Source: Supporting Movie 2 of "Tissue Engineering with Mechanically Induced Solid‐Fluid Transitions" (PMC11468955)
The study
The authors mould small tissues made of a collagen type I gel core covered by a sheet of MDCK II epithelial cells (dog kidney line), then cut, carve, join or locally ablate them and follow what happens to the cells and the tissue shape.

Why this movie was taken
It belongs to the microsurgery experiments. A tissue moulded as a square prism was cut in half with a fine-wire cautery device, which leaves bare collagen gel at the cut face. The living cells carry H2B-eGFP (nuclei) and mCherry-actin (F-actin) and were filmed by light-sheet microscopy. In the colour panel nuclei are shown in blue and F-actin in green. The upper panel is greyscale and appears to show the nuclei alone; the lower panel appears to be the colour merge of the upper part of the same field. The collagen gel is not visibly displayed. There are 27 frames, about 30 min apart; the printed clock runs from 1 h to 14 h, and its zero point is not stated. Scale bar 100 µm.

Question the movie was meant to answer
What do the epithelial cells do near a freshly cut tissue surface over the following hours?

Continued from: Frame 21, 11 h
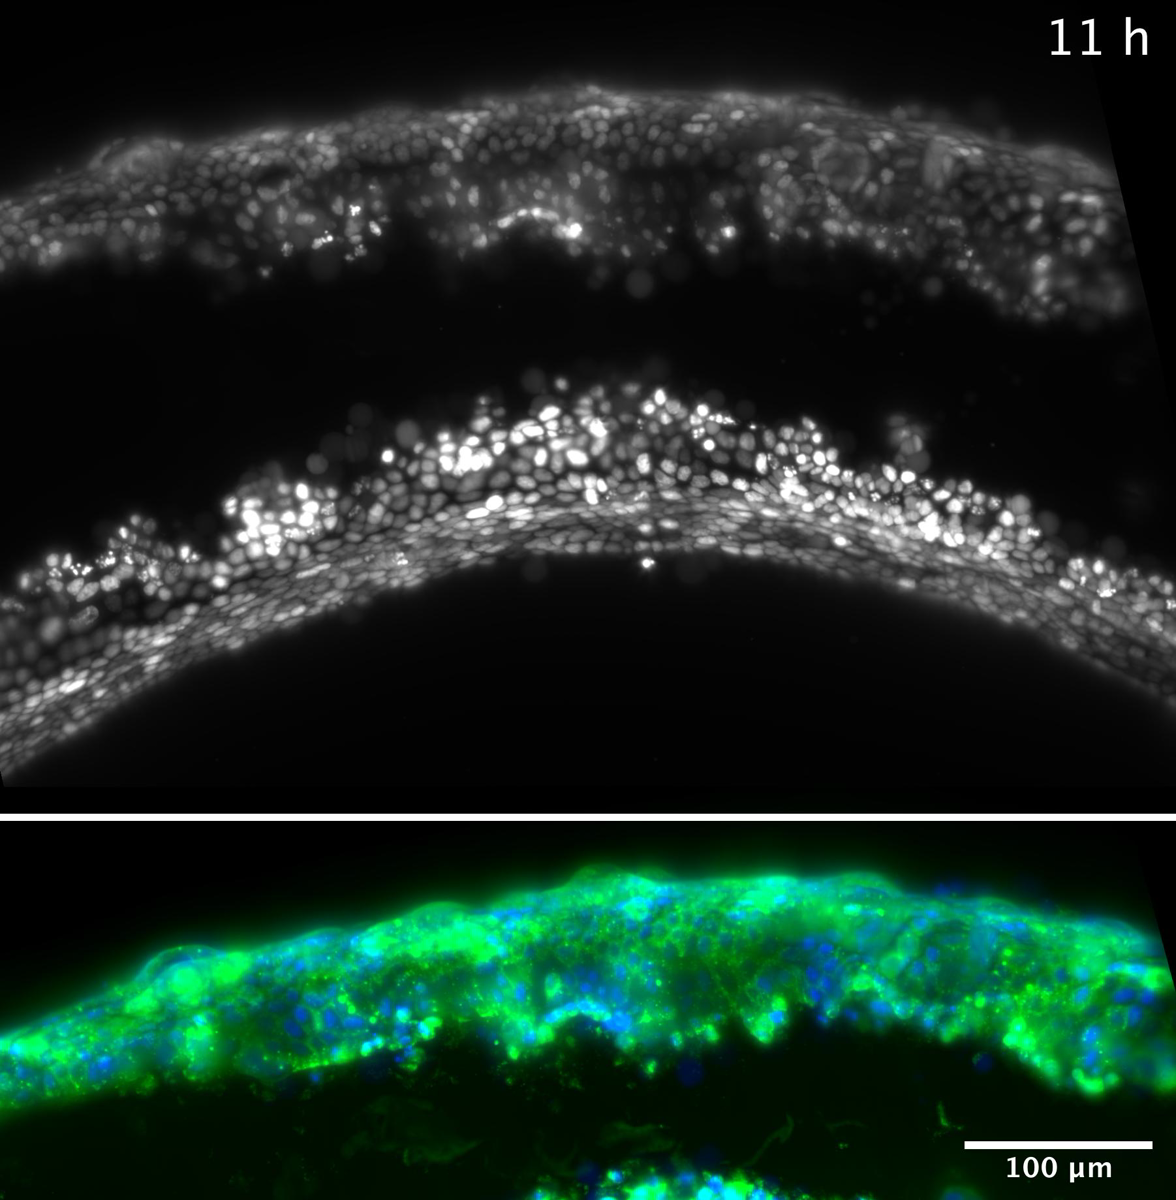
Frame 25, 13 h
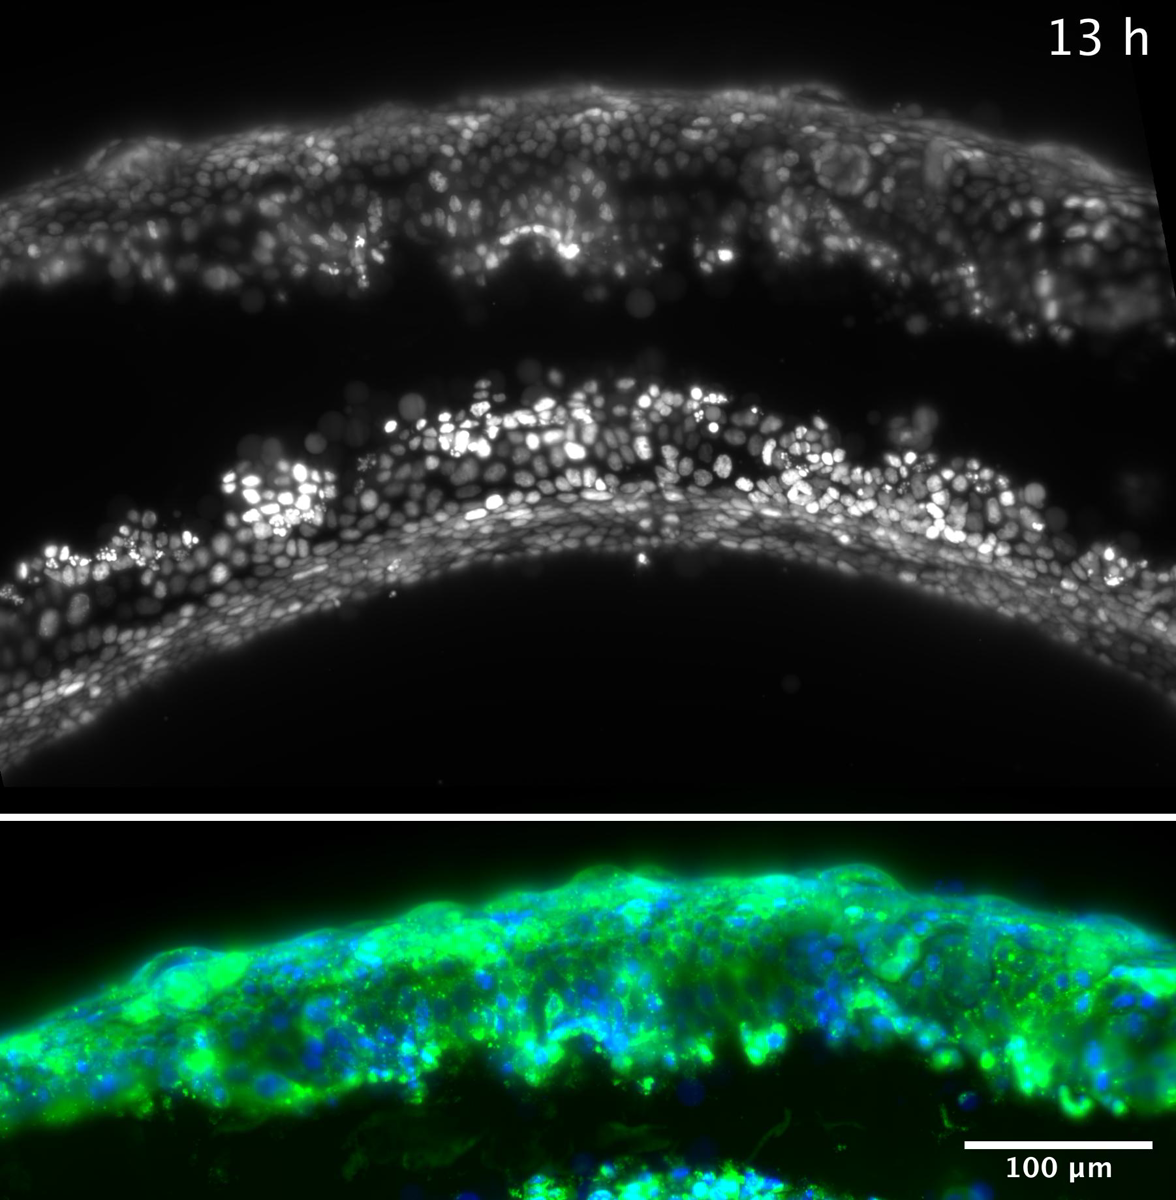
The upper epithelium keeps advancing, now fastest along its left-centre margin, which gains roughly 15–20 µm, with about 10 µm at the far left. A cell with an unusually large oval nucleus, about twice as long as its neighbours', appears at the left-centre edge at about 12 h and then holds its place. A strong F-actin strip runs beside and beyond it, giving a fairly smooth rim. This could be a contractile edge shared by several cells, or mainly the cortex of this one spread cell and its neighbours. The central bay moves about 11 µm and keeps its arc. Behind the front, the F-actin honeycomb shows larger cells, some elongated toward the gap, so the sheet is probably covering new surface partly by stretching while its junctions hold.

In the lower epithelium the outermost tip has nearly stopped, but nuclei behind it become larger and more widely spaced, and dark spaces open among them. These could be broad cytoplasm of flattened cells or real gaps; nuclei alone cannot decide. To the left, a cluster of bright, compact nuclei shifts about 10 µm outward. Such nuclei and fragments now concentrate at the rim, so I would restore part of the first reading: many rim cells are probably damaged, and displaced by living cells spreading behind them. The wound remains open.

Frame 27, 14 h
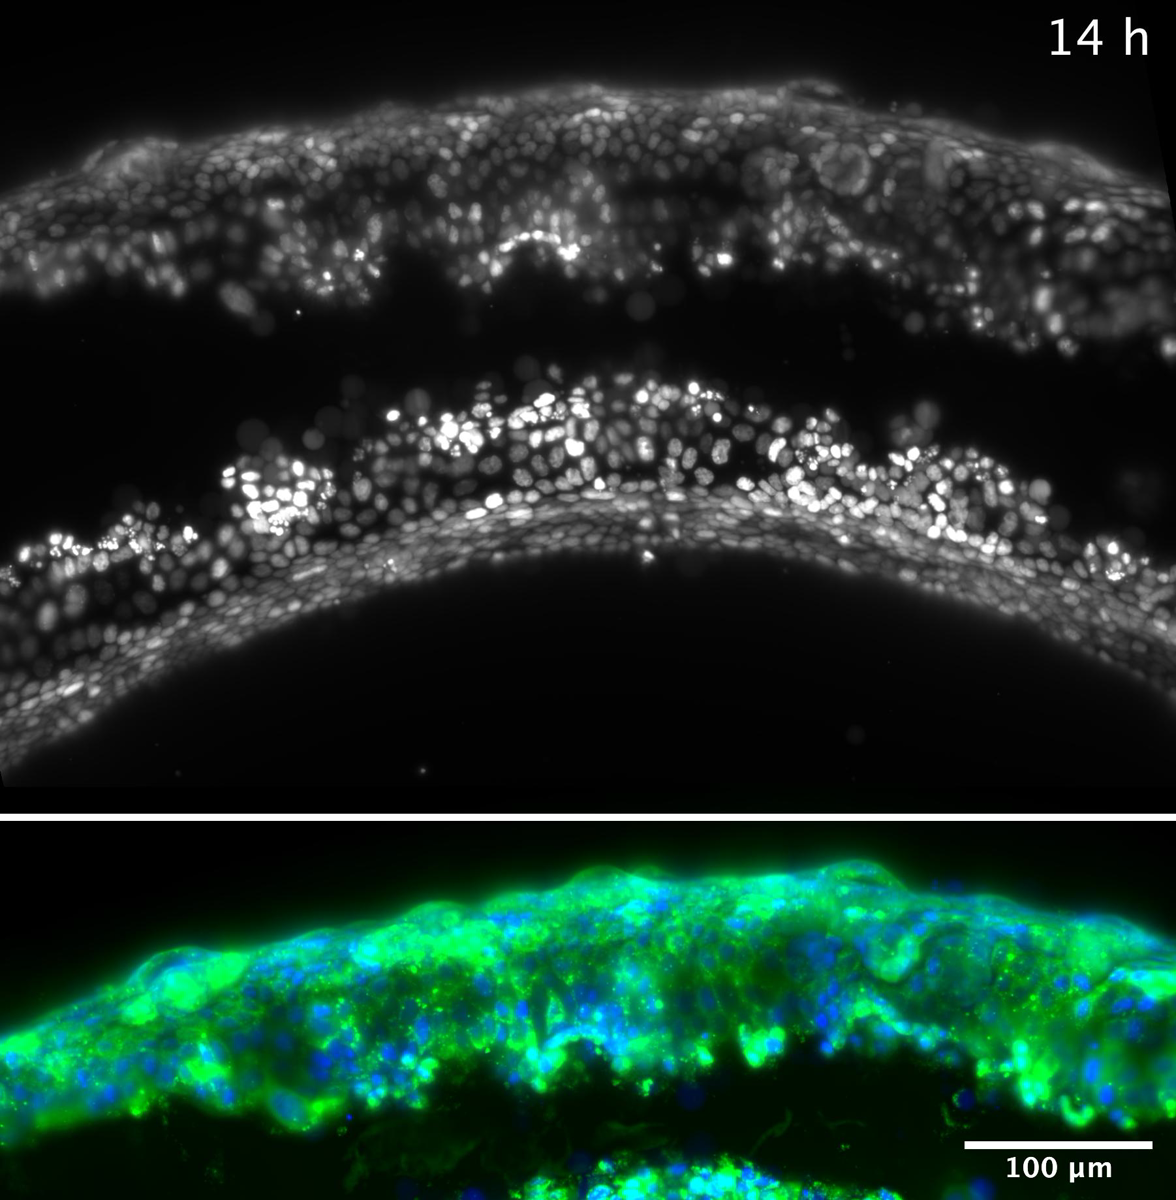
The upper epithelium now pushes out what looks like a leader cell. At its left-centre edge, the cell with the unusually large oval nucleus, nearly still for the previous hour, moves about 15 µm into the wound within the hour, faster than its neighbours, with strong F-actin at its outer side. The smooth rim there becomes a lobe with a shallow recess beside it, so any contractile edge shared along it was at most temporary. In MDCK wounds, leader cells move ahead of followers that are mechanically coupled to them (PMC6110746); here a loosely attached cell being pushed out is also possible. The rest of the upper front eases to about 2–4 µm in this hour: the far left gains about 2–6 µm and the central bay almost nothing.

The lower front is almost still, its rim crowded with bright nuclei and fragments, perhaps because damaged cells obstruct the living ones behind.

At the end, surviving cells have narrowed the wound to roughly 50 µm at mid-tissue, while about 120 µm remains at the far left. It remains open, and nothing here shows the two fronts would fuse.

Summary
A collagen-cored MDCK II epithelium responds to loss of neighbours by extending over what is probably the bare cut face. Cells likely grip collagen through integrins, push forward with actin and pull on followers through cadherin junctions. At 1 h, two cell margins flank a gap about 150–200 µm wide, and very bright compact nuclei crowd the lower margin. The upper sheet starts moving near its middle at 2–3 h and advances along most of its edge by 5 h, in lobes and bays. The lower margin loosens from 5 h and its middle advances fastest at 7–9 h; nuclei behind its rim then become larger and more widely spaced, which fits crowded cells spreading. After 9 h the tip of the lower front slows, but the upper front keeps its pace until about 13 h, with F-actin outlining connected cells behind it. At 14 h a possible leader cell protrudes there while most of the rest slows, and the lower front nearly stalls behind a rim of bright nuclei and fragments. The gap has narrowed to roughly 50–60 µm at mid-tissue, about two-thirds of it by the upper front, stays about 120 µm at the far left, and remains open.

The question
The movie answers it partly. Epithelial cells near the cut move into the wound from both sides within hours, mostly as connected sheets, while some cells at the margins fragment and probably die. The 1, 5, 9 and 14 h frames show the narrowing, and 11 h best shows continuity in the upper sheet. At mid-tissue the upper front averages about 5 µm/h, and its fastest stretches reach 8–9 µm/h, within the 4–11 µm/h reported for MDCK sheet edges on flat surfaces (PMC4831833). Collagen contact is inferred, lower-front actin is mostly outside the merge view, and division, spreading, tissue relaxation and focus shifts are not separated. Closure is not shown.

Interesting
1. Bright nuclei and fragments accumulate at the lower rim and move outward with it (9–14 h). Spreading cells may carry dying neighbours, which then obstruct the front. In the same study's ablation movie, intact nuclei likewise move in as similar fragmented nuclei are cleared. The accumulation is clear, but death is only probable and obstruction is a guess. Caspase and membrane-permeability dyes, or washing the rim clean, would test this.

2. Bright, elongated nuclei keep an arc along one upper bay from 7 to 14 h while the bay advances about 35 µm, with a continuous F-actin rim on its gap side. A contractile cable, known at such bays in MDCK gaps (PMC4510701), probably aligns them; an obstacle fits poorly with this steady advance. The arc and rim are clear, the tension is not. Myosin imaging and laser cutting of the rim would show whether it bears tension.

3. Lower nuclei near the wound enlarge and separate, their median area rising by about half and their density falling by about a third from 7 to 14 h in the middle stretch, while those deeper stay narrow, packed and aligned with the band. Release from crowding may reach only a limited distance, though the deeper cells may simply lie on a surface viewed more edge-on. I am moderately sure of the contrast. Three-dimensional tracking of cell area, with a YAP reporter, could separate these.

